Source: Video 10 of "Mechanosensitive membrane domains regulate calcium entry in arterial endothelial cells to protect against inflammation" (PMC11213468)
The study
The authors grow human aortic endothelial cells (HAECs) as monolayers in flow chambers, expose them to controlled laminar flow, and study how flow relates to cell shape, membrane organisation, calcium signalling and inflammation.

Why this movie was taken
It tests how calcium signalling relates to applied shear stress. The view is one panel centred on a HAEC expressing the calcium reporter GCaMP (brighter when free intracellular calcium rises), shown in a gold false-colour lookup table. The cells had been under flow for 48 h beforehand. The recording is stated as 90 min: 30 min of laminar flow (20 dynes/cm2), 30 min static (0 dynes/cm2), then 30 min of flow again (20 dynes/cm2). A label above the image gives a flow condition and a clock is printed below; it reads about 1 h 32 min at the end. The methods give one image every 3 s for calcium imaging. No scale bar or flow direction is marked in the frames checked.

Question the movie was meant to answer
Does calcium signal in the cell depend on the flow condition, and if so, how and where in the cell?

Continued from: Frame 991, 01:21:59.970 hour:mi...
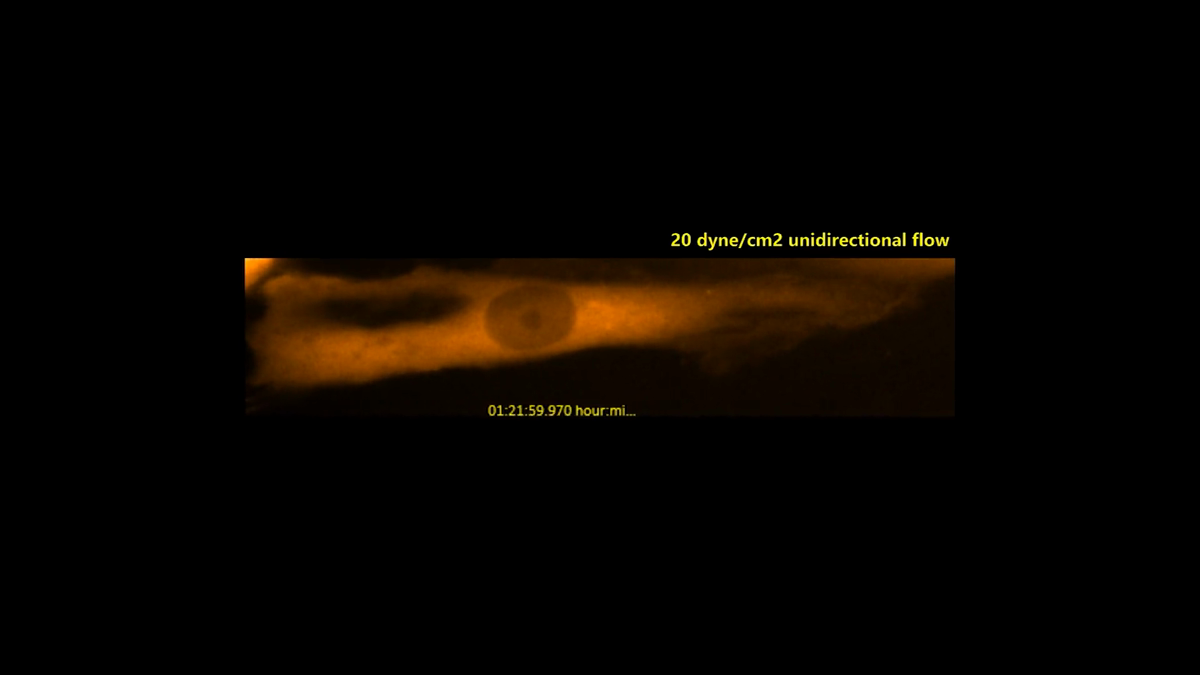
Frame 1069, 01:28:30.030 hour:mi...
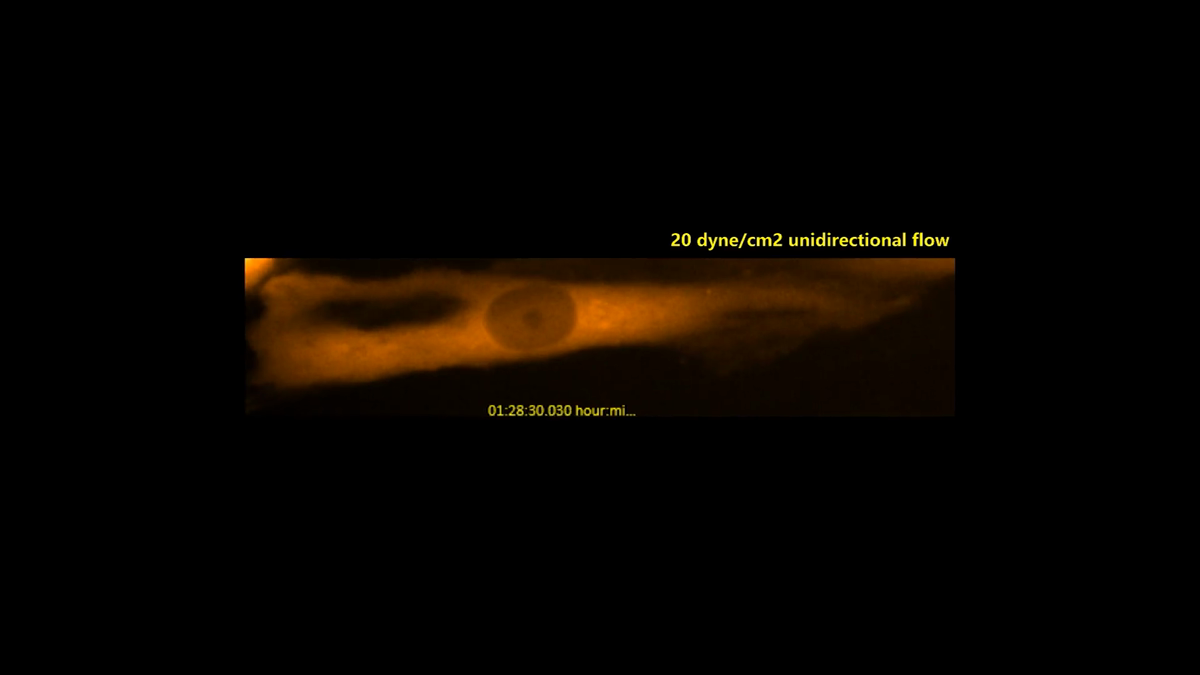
The cell stays calcium-quiet under steady 20 dynes/cm2, with no strong burst in any image from 1:22 to 1:28:30. GCaMP in the tapered arm stays near rest, with at most a change of about 5% toward the tip at 1:27:30. The tip looks slightly sharper from about then, without the broad brightening of earlier bursts, so thin cytoplasm rearranging at its edge is more likely than calcium release. Two clear bursts have been caught since flow returned, against four in the first flow period. The site may be less excitable, but these numbers are small, and bursts shorter than 30 s can fall between images.

The broad end remodels slowly instead. Its upper lobe becomes slightly fuller beside the dark gap by 1:28:30, while cytoplasm near the lower corner thins or dims. Actin-driven redistribution of cytoplasm probably explains this; the change is gradual and patchy, unlike a calcium burst. The nucleus and elongated form hold steady.

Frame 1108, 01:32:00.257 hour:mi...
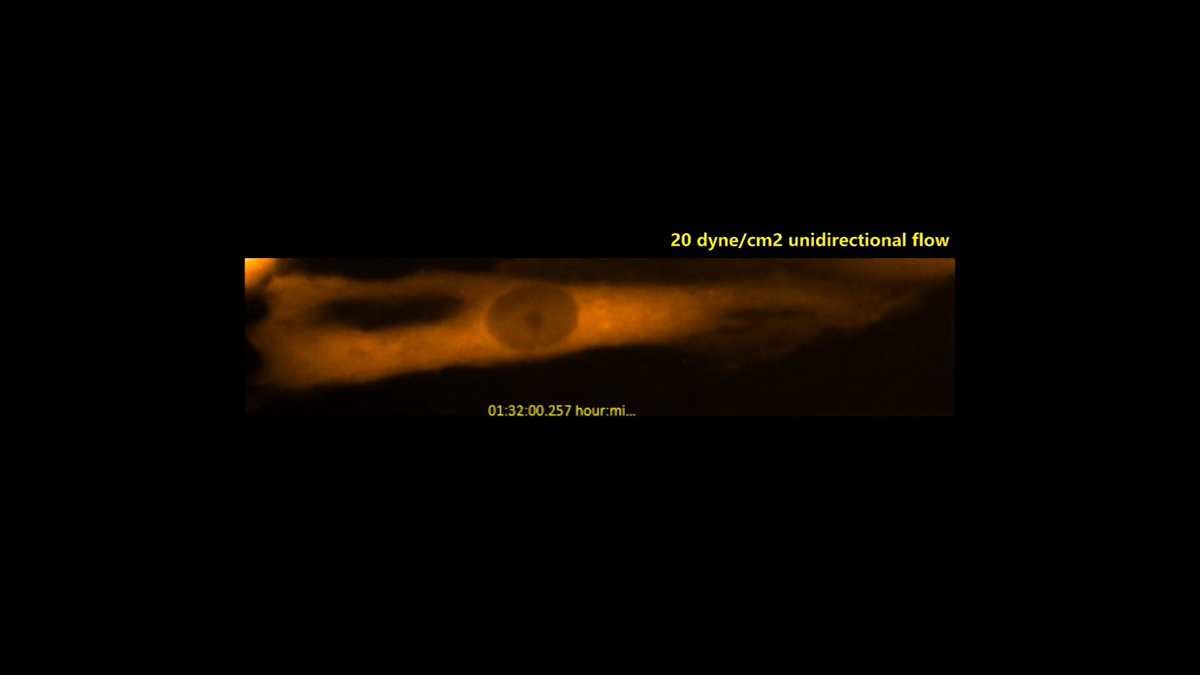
The cell fires another calcium burst from its tapered arm under steady 20 dynes/cm2, then rests to the end of the recording. GCaMP there is near baseline at 1:28:30, clearly brighter at 1:28:59 and back down by 1:29:30. Calcium rises most in the strand beyond the dark streak, by about 60%, and less toward the tip, while perinuclear cytoplasm and the broad end barely change. The burst is weaker than the early near-saturating ones, though its peak may have been missed. The sharp edge at the tip was there before the burst and outlasts it, so it reflects shape rather than calcium.

Overall, seven clear bursts were caught under flow, four before stasis and three after, along with several smaller rises, all in this arm; none was caught in about 60 static images taken at the same 30-s interval. This supports shear-dependent, local excitability, probably through clustered mechanosensitive or ATP-gated channels, with pumps limiting spread. The active part shifts along the arm from burst to burst, so the arm is an excitable region rather than a single point. One cell imaged every 30 s cannot exclude very short static bursts or identify the channel.

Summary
This flow-adapted aortic endothelial cell produces brief, local calcium bursts and clears them while shear continues. Under 20 dynes/cm2, GCaMP flared in one tapered arm at 1:00, 5:30 and 11:00, and more weakly at 28:00, each time in a single image, with the arm back at rest 30 s later. The broad, opposite end never took part; the cytoplasm beside the nucleus joined clearly only at its arm side at 11:00. The active part varied: the whole arm at 1:00, its outer half at 5:30, its inner half at 11:00. Channels clustered in the arm, perhaps coupled to store release, probably start each burst, while pumps and buffers end and confine it.

No burst was seen during stasis, from about 30:00 to 1:00:30. The arm fired again at 1:03:00, about 2.5 min after flow returned, and at 1:14:00 and 1:28:59. Smaller rises came only under flow (2:00, 9:00, 13:59, 26:00, 1:10:00, 1:11:30, 1:16:59, 1:21:30). The whole field, including nucleus, neighbours and background, brightened when flow restarted, which is mainly optical. The cell stayed elongated throughout, although its broad end spread under flow and partly withdrew during stasis, and its nucleus moved slightly toward that end once flow stopped.

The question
For this cell, yes: calcium signalling depended on flow. All seven clear bursts and all smaller rises came under flow, and none in about 60 static images taken at the same 30-s interval. Prompt renewed firing in the same arm makes bleaching or damage a poor explanation for the silence. The signal is local to the tapered arm, often its strand beyond the dark streak, and not the whole cell. This is probably the downstream end, judging from a companion recording with the same layout.

The file shows one image every 30 s, so shorter bursts can be missed in either condition, and flow alone did not guarantee firing (quiet from 14:30 to 25:30). The mechanism, and whether other cells behave alike, remain open.

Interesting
1. Bursts started in different parts of the same arm (outer half at 5:30, inner half at 11:00). Several patches of channels or stores may share one excitable region. Confidence is moderate that the active area varies, low that there are separate starting points, since one image may catch a spreading signal. Image at 1 s or faster and map where each burst begins.

2. Early strong bursts were about 5 min apart, but this spacing did not last, and weak rises followed strong ones by 1 to 8.5 min. In a companion recording of another aligned cell, imaged about every 15 s, bursts at the downstream end lasted one image and were at times only about a minute apart, so the present movie probably misses many. Confidence in any rhythm is low. Analyse the original fast recording, with an ER calcium sensor and with SERCA or calcium entry blocked.

3. The nucleus held still for 30 min of flow, began moving toward the broad end within about a minute of flow stopping, shifted about 7% of its length by 1:00:00, and recovered about a quarter of this after flow returned. If the arm is downstream, this fits release and return of drag on the nucleus, which in other endothelial cells pushes it downstream (PMC3798183). Confidence is high for the shift during stasis, low for its cause, and low for the small return, which coincided with a focus change. Track nuclei with fixed fiducial marks, with and without actomyosin inhibitors.

